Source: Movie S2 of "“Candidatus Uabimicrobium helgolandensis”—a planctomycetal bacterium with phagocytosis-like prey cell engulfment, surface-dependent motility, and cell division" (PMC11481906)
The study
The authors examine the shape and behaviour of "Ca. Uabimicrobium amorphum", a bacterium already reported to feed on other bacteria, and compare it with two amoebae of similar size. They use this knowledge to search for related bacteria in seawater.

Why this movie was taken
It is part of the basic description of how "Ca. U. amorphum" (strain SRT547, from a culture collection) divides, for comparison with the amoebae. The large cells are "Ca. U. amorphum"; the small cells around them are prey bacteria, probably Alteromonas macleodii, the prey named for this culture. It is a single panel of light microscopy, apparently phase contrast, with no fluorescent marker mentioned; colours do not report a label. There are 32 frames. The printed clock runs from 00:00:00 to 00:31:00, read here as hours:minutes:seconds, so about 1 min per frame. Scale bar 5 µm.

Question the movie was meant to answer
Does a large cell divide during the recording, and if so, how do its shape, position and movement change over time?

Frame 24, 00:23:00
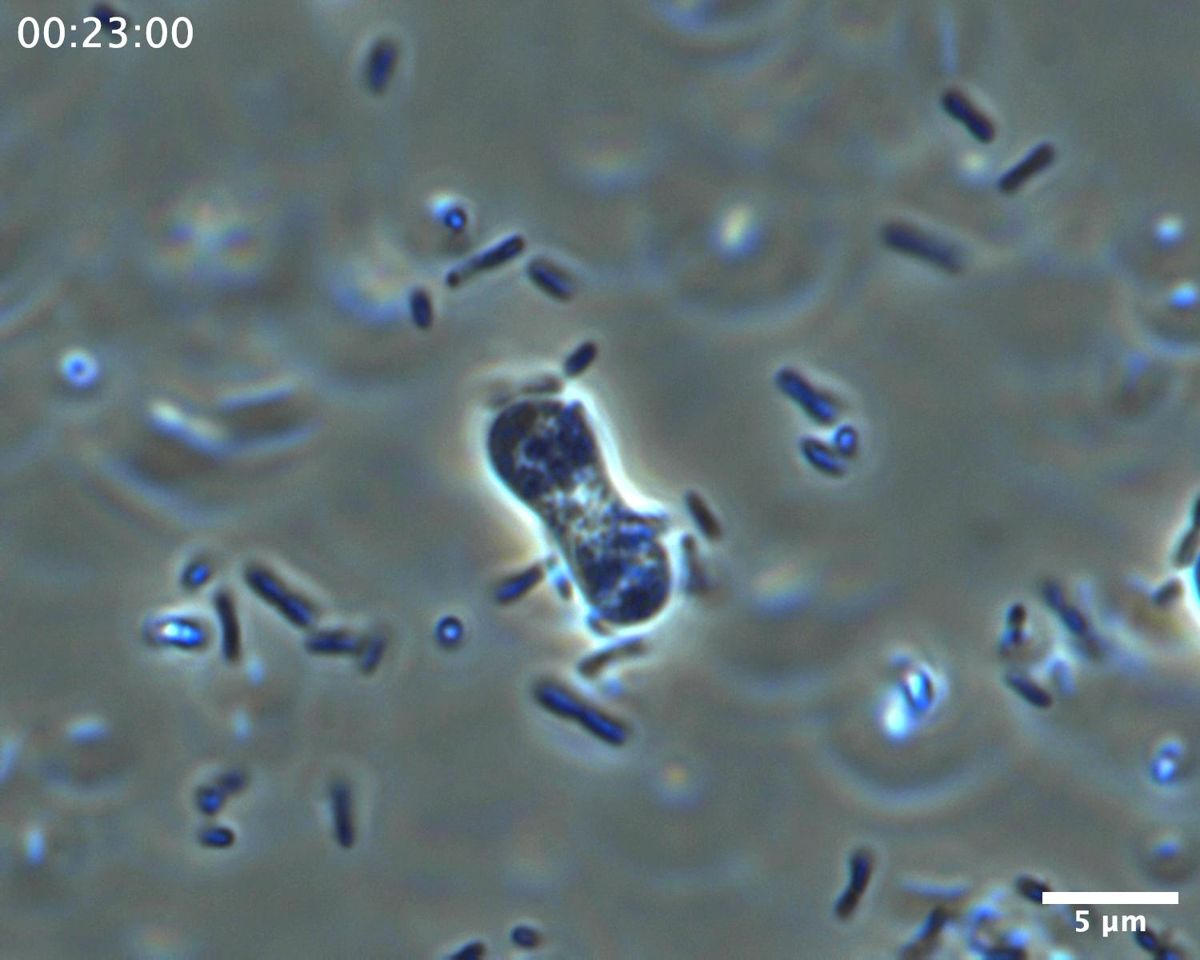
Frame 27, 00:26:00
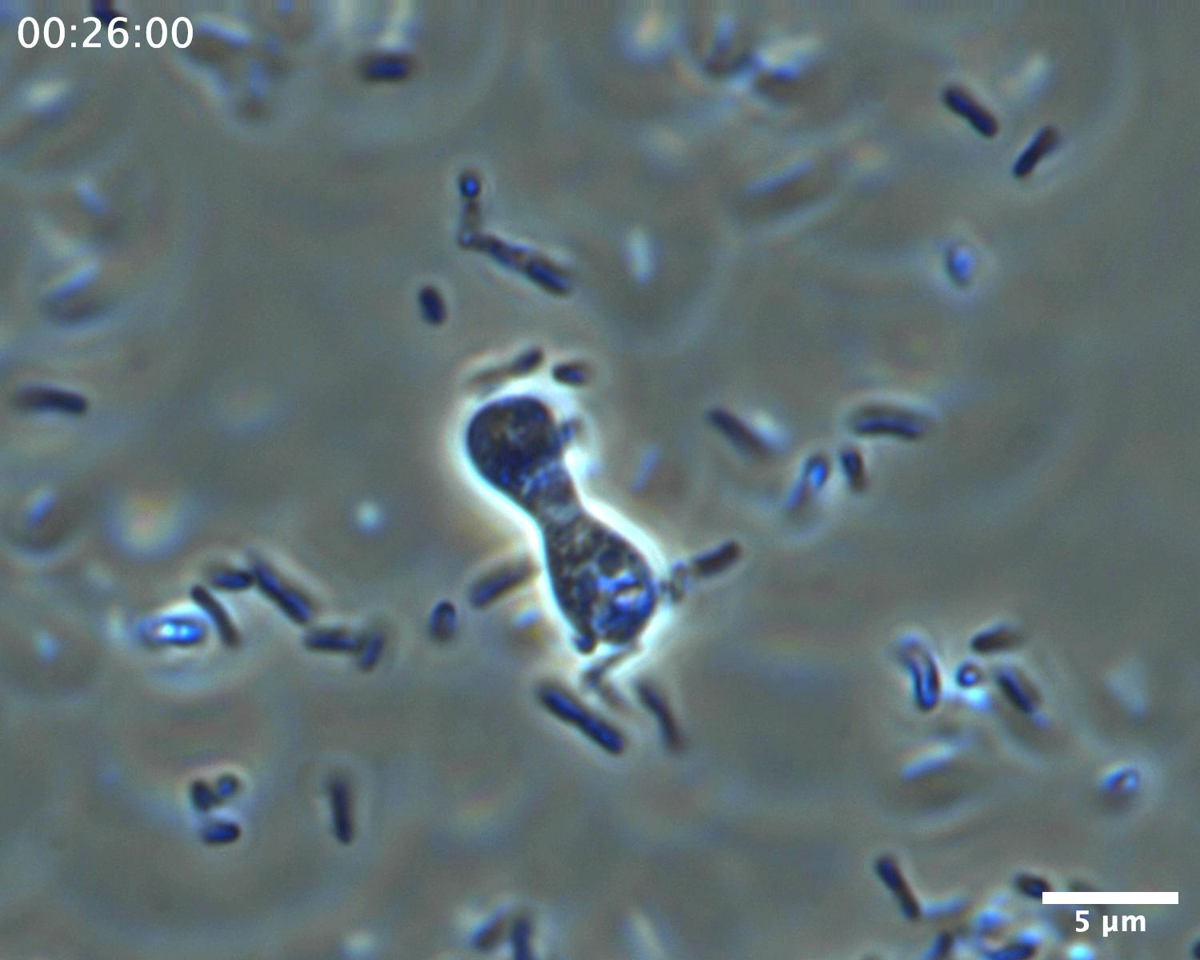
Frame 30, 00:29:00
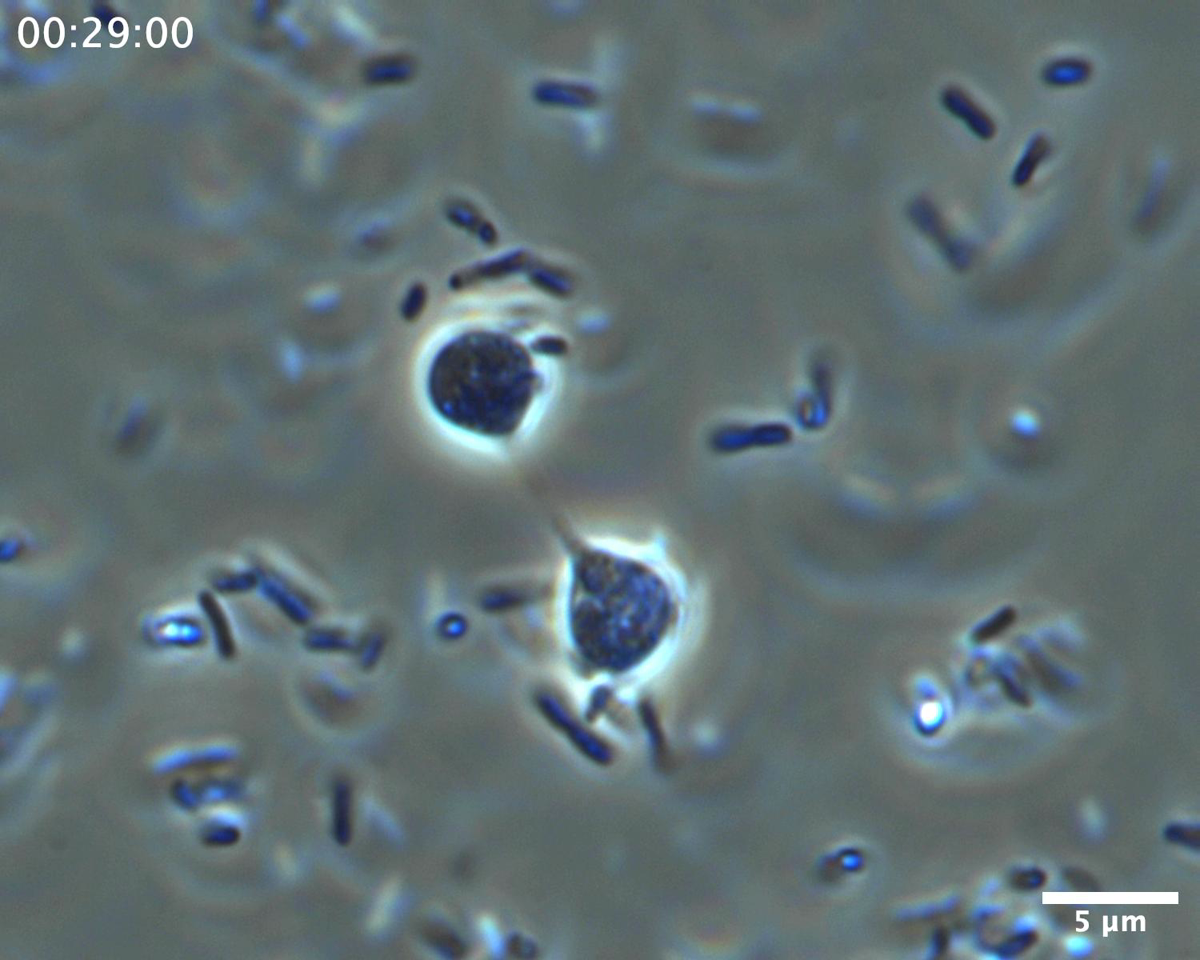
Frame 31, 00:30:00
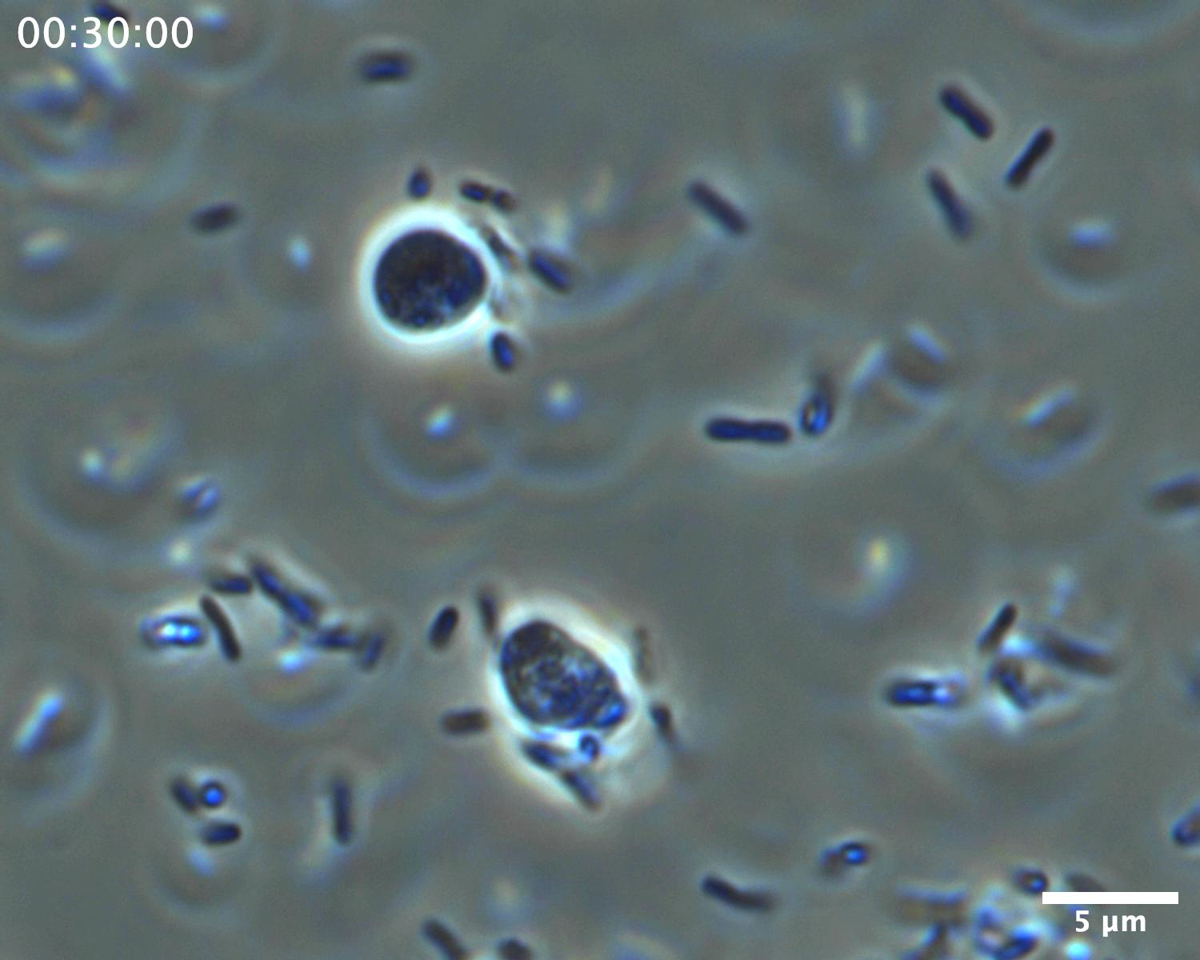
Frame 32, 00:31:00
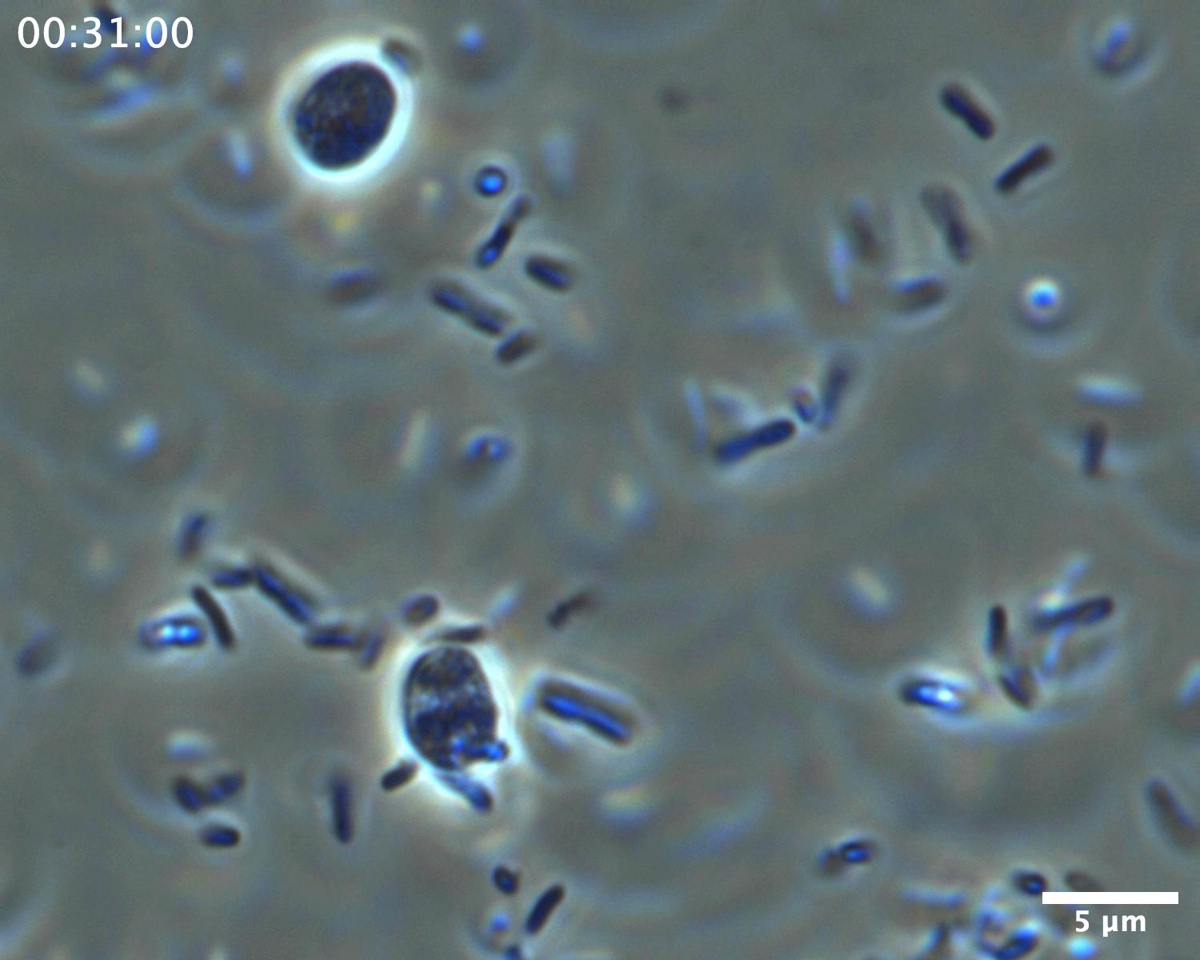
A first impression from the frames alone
Final separation looks like traction pulling a cytoplasmic bridge into a thread, without a visible septum. Seen: the waist narrows from about 3 µm at 00:23 to 1.8 µm at 00:26 and about 0.5 µm at 00:28. A thread 4-5 µm long follows at 00:29, and none is visible at 00:30. The neck is a smooth, lengthening taper with no cross-wall. The daughters move in opposite directions while settled rods stay put, and they keep moving afterwards. Inference: the cells probably finish division by crawling apart, convergent with traction-assisted division in some amoebae. Elastic or surface-tension-driven thinning of a soft neck could contribute. The abrupt speed-up suggests two phases, although it rests on one division at one frame per minute.

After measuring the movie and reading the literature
Predatory bacterium's daughters crawl apart, snapping a thread
In the one division filmed, a large bacterium that eats other bacteria narrows in the middle and its halves move apart, drawing the last link into a thin thread that is no longer seen a minute later; the source paper already describes this.

The cause cannot be settled from this movie: it holds one division, no detached-cell control, no force measurement and no view inside the neck.

What is seen is sound. In this cell of the bacterium-eating planctomycete Ca. Uabimicrobium amorphum, the waist falls from 3.48 µm at 19 min to 2.8 at 23, 1.7 at 26 and 0.44 at 28 min. An independent measure, the distance between the bright halos, falls in parallel. A thread spans 4-5 µm at 29 min, already very faint in the middle. My first test for it at 30 min used the wrong line. Repeated properly, no straight thread is detected, but an artificial one as faint as the middle of the 29-min thread would have been missed. Distant rods stay put and registration shows no important drift.

Four results qualify the reader's account. Narrowing begins at 19-20 min. The upper lobe does most of the travelling. A rod next to the lower lobe appears to move with it. And an arc and rounded body cross the neck at 26 min, so 'no cross-wall' goes beyond what phase contrast can tell.

Pulling by crawling daughters fits the end well. Separation rises from 0.12 to 0.75 µm/min as narrowing speeds up from 0.19 to 0.59, the cells taper toward the thread, and both then move off at about the speed of undivided neighbours. Motility simply resuming as division ends would look similar at one frame per minute.

The earlier narrowing is less clear. The waist loses 1.2 µm while the lobes separate by 0.73 µm. I first took this to exclude stretching; the check shows it does so only for a neck longer than about 0.5 µm at unchanged cell height. Constriction or surface tension may help, as in a Dictyostelium model, but this is not shown.

The paper reports the central point: a surface needed for the dividing force, and poles crawling apart until the thread breaks. Fig 1b shows this very division and Fig 1c a second strain; the Fig S1 legend says the thread tears as cells walk apart, though the Fig S1 image could not be opened. The one Hartmannella division filmed forms no long thread. Motility-assisted division is also described for Mycoplasma pneumoniae. What is left is a time course from one cell.

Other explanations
A. Surface-tension or elastic thinning of a soft neck, with crawling adding length. For: smooth neck, steady early narrowing with slowly separating lobes, upper lobe rounds and darkens. Against: does not by itself carry the cells several µm apart. Contributes about 45%; sole cause about 10%.
B. Unseen contractile structure or septum. For: narrowing is under way before fast separation; transient arc at 26:00. Against: the paper's gene analysis finds most canonical division genes missing; the 4-5 µm thread. Contributes about 20%.
C. Motility resumes when division ends and the thread is a passive consequence. One frame per minute cannot separate this from traction causing the break. About 25%.
D. Drift, focus or flow artefact. Against: distant rods fixed, bridge seen directly. <2% for the division; focus may account for part of the fading of the thread at 29:00.

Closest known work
Nearest: PMC11481906 (opened, source): same claim and same movie. Left as new: only the measured time course of one cell.
PMC8475190 (opened at passages): Mycoplasma genitalium; says motility seems the primary force facilitating cytokinesis in M. pneumoniae, citing Hasselbring 2006, which I did not open. Same principle in other bacteria; small cells with a terminal organelle.
PMC6906331 (opened at passages): first description of Ca. Uab amorphum; gliding, 'binary fission', no thread in the passages found.
PMC3343096 (opened at passages): Dictyostelium model; adhesion plus protrusion or myosin starts the furrow, Laplace-like pressure continues it; crawling apart alone gives large pole separation.
PMC5735089 (opened at passages): detached Dictyostelium furrow but fail abscission (55 of 55 cells); traction suggested for the last step.
PMC5123018 (search listing only): Listeria L-form vesicles remain transiently linked.

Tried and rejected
The first 30:00 thread test used a line that missed the daughters and was replaced by a scan with injected threads. The claim that early narrowing cannot be stretching was withdrawn after the neck-length check. Dark-threshold segmentation broke up granular cells; two ray-based edge finders stuck on bright granules and were replaced by a continuous contour. The full-resolution halo tracker printed nothing; the coarse rerun is rough and its frame-32 lower daughter includes rods. Volume estimates (80 to 60 µm³) unused because cell height is unknown. The contour's 0.56 µm waist at 29:00 is unreliable. Movies S1 and S4 show feeding, not a Uabimicrobium division. A search for M. pneumoniae division did not list Hasselbring 2006.

